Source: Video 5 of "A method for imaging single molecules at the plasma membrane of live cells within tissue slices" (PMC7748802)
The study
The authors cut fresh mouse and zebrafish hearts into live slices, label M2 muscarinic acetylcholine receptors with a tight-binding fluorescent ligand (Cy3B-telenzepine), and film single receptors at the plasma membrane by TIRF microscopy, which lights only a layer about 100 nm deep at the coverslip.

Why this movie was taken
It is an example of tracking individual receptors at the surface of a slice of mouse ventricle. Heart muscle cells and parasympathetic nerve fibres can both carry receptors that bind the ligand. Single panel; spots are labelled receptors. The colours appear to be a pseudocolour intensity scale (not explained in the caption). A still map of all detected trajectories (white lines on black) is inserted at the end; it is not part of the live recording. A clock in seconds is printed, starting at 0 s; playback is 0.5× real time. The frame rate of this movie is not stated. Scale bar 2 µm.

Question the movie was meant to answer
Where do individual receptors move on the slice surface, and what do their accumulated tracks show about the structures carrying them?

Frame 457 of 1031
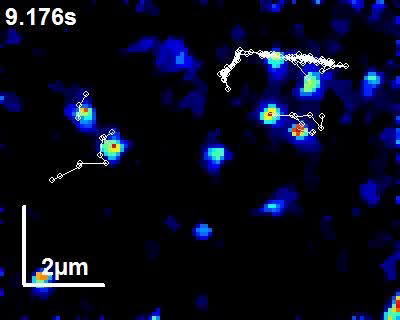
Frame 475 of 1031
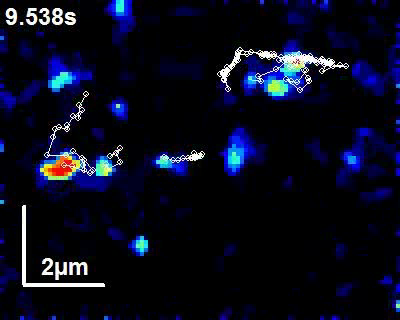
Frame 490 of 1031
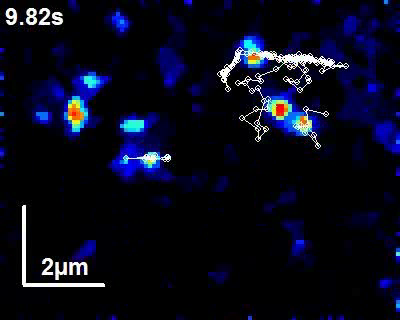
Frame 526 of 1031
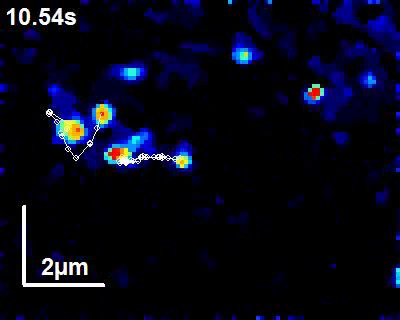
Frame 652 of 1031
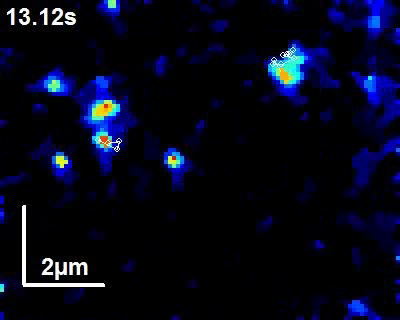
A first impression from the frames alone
The guided line follows the larger patch's border, while the small patch has no such rim. The map shows a dense line along two sides of the larger patch, with very few tracks beyond it, and the tracks of frames 401-490 follow it live. A separate fibre crossing by chance would be unlikely to follow the border so closely. Three explanations remain (inference). The patch could be a thin veil spread between stiff ribs of a branched process. The rim could be a steep side wall seen edge-on, where two-dimensional diffusion projects as a line. Or a fibre could bound the cell's contact with the glass. The lines that leave the patch favour ribs or a fibre over a side wall alone. The small patch lacks a rim, so the two patches may differ in kind.

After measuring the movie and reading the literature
Rim of larger patch looks like separate fibre
At this one site, the line along two sides of the larger receptor patch belongs to a thin branching fibre that runs on beyond the patch, and only 6 of 161 isolated receptors on it appeared inside the patch 40 ms later, far fewer than across a line drawn within a patch, so it is more likely a neighbouring fibre (the authors say nerve) than the patch's own edge, although the reverse count could not confirm this.

In this slice of mouse ventricle, labelled receptors trace two rounded patches and a thin branching line. The reader asked whether the line along the larger patch is the edge of one membrane sheet. Two things stand in the way of a firm answer: no electron microscopy or nerve marker exists for the site, and one of my own tests gave no support. Receptors just inside the patch reached the line as often (3 of 20) as they reached a virtual line drawn within the patch (66 of 393).

The line itself is real. It appears in raw-pixel projections without tracking. Along the side, spots are about four times denser on it than in the patch, and nearly absent outside. Along the top the border is weaker. The lower arm leaves the patch and bounds nothing.

The projections show a network: the line joins the bridge, the lower arm and a dim fibre arriving from the left edge. A side wall seen edge-on would not continue like this, and the authors' simulated cube has no dense rim.

Do receptors leave the line for the patch? Of 161 isolated spots on the side or top, 6 were more than 0.3 µm inside the patch 40 ms later, and 4 were outside, where false links are likely. The same measurement across virtual lines inside patches found 226 of 558, about 20% per side, so it can see free exchange. From the junction, 21 of 29 spots went to one of the three arms and 1 to the patch; from further along the bridge, 0 of 43 reached another arm. Two drawn tracks mix line and patch, including that of frames 401-490; both switch where spots meet, so I infer tracker swaps.

Together these favour a separate fibre, at about 78%. The one-sheet veil remains at about 14%, because the reverse count is too small to exclude exchange.

The contrast with the small patch is weaker than stated. A dim, hardly tracked fibre passes 0.3-0.5 µm above it. Nothing measured shows the patches differ in kind.

The source paper already shows this site in Fig. 5, calls the lines parasympathetic nerve fibres, and says receptors do not move between nerve and myocyte. My outward count agrees; my reverse count neither supports nor contradicts it. The earlier slice study describes round footprints, without a bounding fibre in the passages read.

What remains is that a fibre follows part of one footprint's border. Why is untested; chance, a groove between cells, or a fibre limiting contact are all possible. None of three other movies repeats it.

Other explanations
Stiff ribs with a thin veil in one membrane (about 14%). For: border position; reverse exchange not below control (3 of 20 against 66 of 393); two drawn tracks mix line and patch. Against: outward exchange 6 of 161, against about 20% per side in the control; both mixed tracks switch where two spots meet. A barrier at the rib base could rescue it.

Steep side wall seen edge-on (about 5%). For: the line is at the border. Against: it continues off the patch; V6's simulated cube, with side walls, has only a slight edge rise. Spot-brightness SD/mean on side and top (0.34-0.35) matches bridge and lower arm (0.34, 0.33), but saturation makes this weak.

Line created by the tracker (under 3%). Against: visible in raw-pixel projections.

Non-nerve process, for example telocyte or muscle-cell process (about 18%, within the separate-membrane case). Untested: no marker.

Patches differ in kind (about 10%). For: only one has a hugging line. Against: a fibre also skirts the small patch; median spot brightness 1.23 and 1.28; both have high mobility in Fig. 5B.

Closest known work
PMC7748802 (source; passages opened): same site, fibre and claim of no exchange. Left as new: the counts of outward exchange with a positive control, the untracked fibre beside the small patch, and the border-following, which the passages read do not mention.
PMC3605596 (passages opened) is the nearest other paper: M2 receptors tracked in mouse heart slices by TIRF, with circular cell footprints; no bounding fibre in the passages read.
PMC9321700 (search opening only): sympathetic neuro-cardiac junctions; not receptor tracking.
PMC4224550 (search opening only): thin telocyte processes in heart; a lead for the non-nerve rival.
PMC7754681 (commentary) was unavailable.

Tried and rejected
Polar density scan of the track map crashed part-way; replaced by checks. Counting vanishing track overlays can merge tracks ending together, so only viewed shapes were used. Reverse exchange shows no deficit (3 of 20 against 66 of 393) and is reported as unsupportive. Bridge to side or lower arm: 0 of 43; bridge to small patch: 2 of 43; small-patch root to bridge: 0 of 22. Spot brightness as a height gauge is limited by saturation and overlays. Crossing of patches by other fibres in Fig. 5A was judged by eye only.

